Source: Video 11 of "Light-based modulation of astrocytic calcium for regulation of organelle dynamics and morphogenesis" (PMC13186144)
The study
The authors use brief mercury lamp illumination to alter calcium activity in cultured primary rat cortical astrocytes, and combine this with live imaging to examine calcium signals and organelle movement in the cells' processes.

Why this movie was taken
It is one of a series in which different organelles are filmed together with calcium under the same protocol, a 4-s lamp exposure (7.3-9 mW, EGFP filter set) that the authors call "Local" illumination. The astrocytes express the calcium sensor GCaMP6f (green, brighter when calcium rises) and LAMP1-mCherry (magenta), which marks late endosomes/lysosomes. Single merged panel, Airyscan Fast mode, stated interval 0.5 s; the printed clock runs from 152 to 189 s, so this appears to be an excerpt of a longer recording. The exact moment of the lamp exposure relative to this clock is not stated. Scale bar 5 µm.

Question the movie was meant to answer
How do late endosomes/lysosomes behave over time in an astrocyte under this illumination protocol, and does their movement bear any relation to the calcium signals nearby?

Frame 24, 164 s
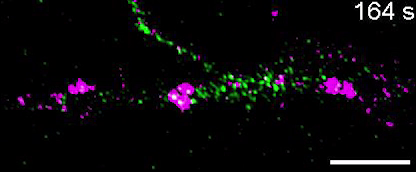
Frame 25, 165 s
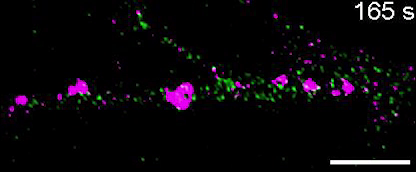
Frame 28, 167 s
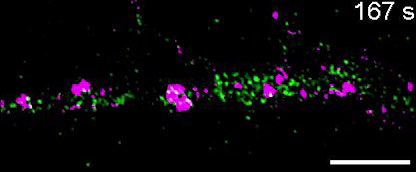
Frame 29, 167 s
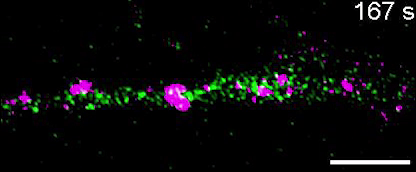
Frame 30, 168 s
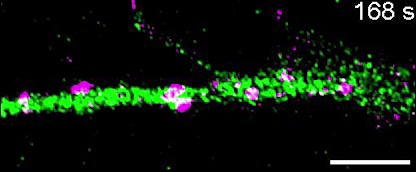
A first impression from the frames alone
Two calcium domains with the docked lysosome cluster at their border, and a second rise strongest on the opposite side. At 164 s the GCaMP6f signal fills the branch and the process on the junction side and ends near the trio. In frame 28 two active patches lie on either side with a weak gap around the trio. At the peak (frame 30) the pattern reverses: the brightest, most continuous signal is beyond the trio, and that side also keeps signal longest (frames 32-34). This looks less like one wave than two sources, one near the branch and one toward the far edge, joining near the trio (inference). The large lysosomes may narrow the cytosol and slow diffusion there, or the border may simply be where process geometry or ER content changes.

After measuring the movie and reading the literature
Two calcium patches merge; lysosomes probably bystanders
In one astrocyte process a small calcium rise at a branch is followed about two seconds later by two separate active patches that fill in together, but the quiet gap lies beside the lysosome cluster rather than on it, so the cluster is probably not what divides them.

The tests that would settle the cause - fast line scans, a volume or ER marker, and a calcium event after the lysosome cluster has moved - cannot be run here: no later event occurs in frames 37-69. What follows is one cell and two linked calcium episodes.

The calcium pattern is real. At frame 24 the side branch and its mouth brighten from about 8 to 47 grey levels while the left process stays quiet. The left edge of this spike falls inside the lysosome trio, at x=187. Two seconds later, in frame 28, two patches are active, at 20 on the left and 42 at the junction, with a silent 2-µm stretch between. A dip that deep was absent from 53 quiet frames and had a chance of 0.0002 or less under noise matched to the measured scatter, though it lasts one frame. The patches are joined by frame 29 and the process peaks together in frame 30.

The lysosome part is poorly supported. The silent stretch lies left of the trio, and the trio is active with the junction side. The weakest point moves, to x=208 at the peak and then to 165-193, at or near the trio, in the decay. In frames 25, 26 and 28 the step is near the branch mouth. Lysosome pixels are not consistently dimmer in green. Large LAMP1 objects are common: 43-65% of the axis is within 1 µm of one, so coincidence is likely. The claimed reversal is 13-19% with saturation, and the longer left signal is distinct only in frame 34.

Two starts are a minority pattern. Including this episode they were clear in 2 of 9 events over four movies: here and in Video 10's second event, which begins at both ends before the middle fills. Video 10's first event is a one-way front, showing that a wave can be followed at this rate. Video 7 gave 0 of 3 clear cases (one patchy) and Video 14, with lysosomes marked, 0 of 2 and no visible stop at them.

The authors report hotspots and multifocal spikes before global events, and plot this excerpt as unlocated traces. The nearest outside paper opened, PMC7170846, shows isolated nodes at branch points. My reading is a two-start episode near a branch, about 65% likely, with incidental lysosomes. That each patch is a release site is inferred. A lysosome barrier stands at about 3%.

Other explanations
1) Lysosome trio as a diffusion barrier, about 4%. For: frame-24 left edge falls within it (CI 172-202); dips at x 165-193 in frames 31-33 lie at or near it. Against: trio active in both episodes; frame-28 gap beside it; weak point moves; green over lysosomes v same columns beside them is 25 v 7, 43 v 50, 126 v 105, 98 v 63, 21 v 28 (frames 24, 29-32), no consistent deficit; chance is high, as 43-65% of the axis lies within 1 µm of a large LAMP1 object after removing the scale bar. 2) Geometry at the branch mouth sets the step, about 40% as a contributor, not exclusive. For: step at x 199-215 in frames 25, 26 and 28, dip at 208 in frame 30. Against: width changes only modestly (28 to 34 px), frame 24's edge is further left, no volume marker. 3) One wave from the junction, unresolved at 0.5 s, about 20%. For: junction leads; 6 of the 9 events counted are one-sided or too fast to resolve. Against: silent gap in frame 28; a travelling front is resolvable in Video 10 event 1. 4) Noise or clipping for the gap, about 10%: single frame, 72% of mask pixels below 5 in a quiet frame, but see a check. 5) Local ER or IP3R content: untestable here.

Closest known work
PMC13186144 (source, opened in passages) is nearest: same cells and method, hotspots and multifocal starts; differs in not mapping borders. PMC7170846 (opened in passages): nodes, often at branch points, are diffusionally isolated and host confined calcium events that sometimes spread; differs in scale (spongiform domain, slices) and no lysosomes. PMC11649242 (opened in passages): independent domains become cell-wide above a spatial threshold; in vivo and coarser. PMC6726244 (opened in passages): simulated calcium in fine processes. PMC11469046 (abstract only): photothermal release from capsules in endo-lysosomes; lysosomes as source, not border. Six searches gave no lysosome cluster as a calcium border. Left as new: only one more example of a two-patch onset at a branch; no new mechanism.

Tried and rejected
Lysosomes excluding green: no consistent deficit. Strong peak reversal: 13-19%, with saturation. Longer left signal: frame 34 only. Fixed border at the trio: weak point moves. Repeated frames: all consecutive frames differ. Noise for the gap: rejected with a heavier noise model and quiet frames. My first axis count included a scale-bar object and was redone. Barrier in Video 14: both events spread from the lysosome-rich wide end with a graded decline, no stop seen. Two starts as the usual pattern: rejected, 2 of 9 events.

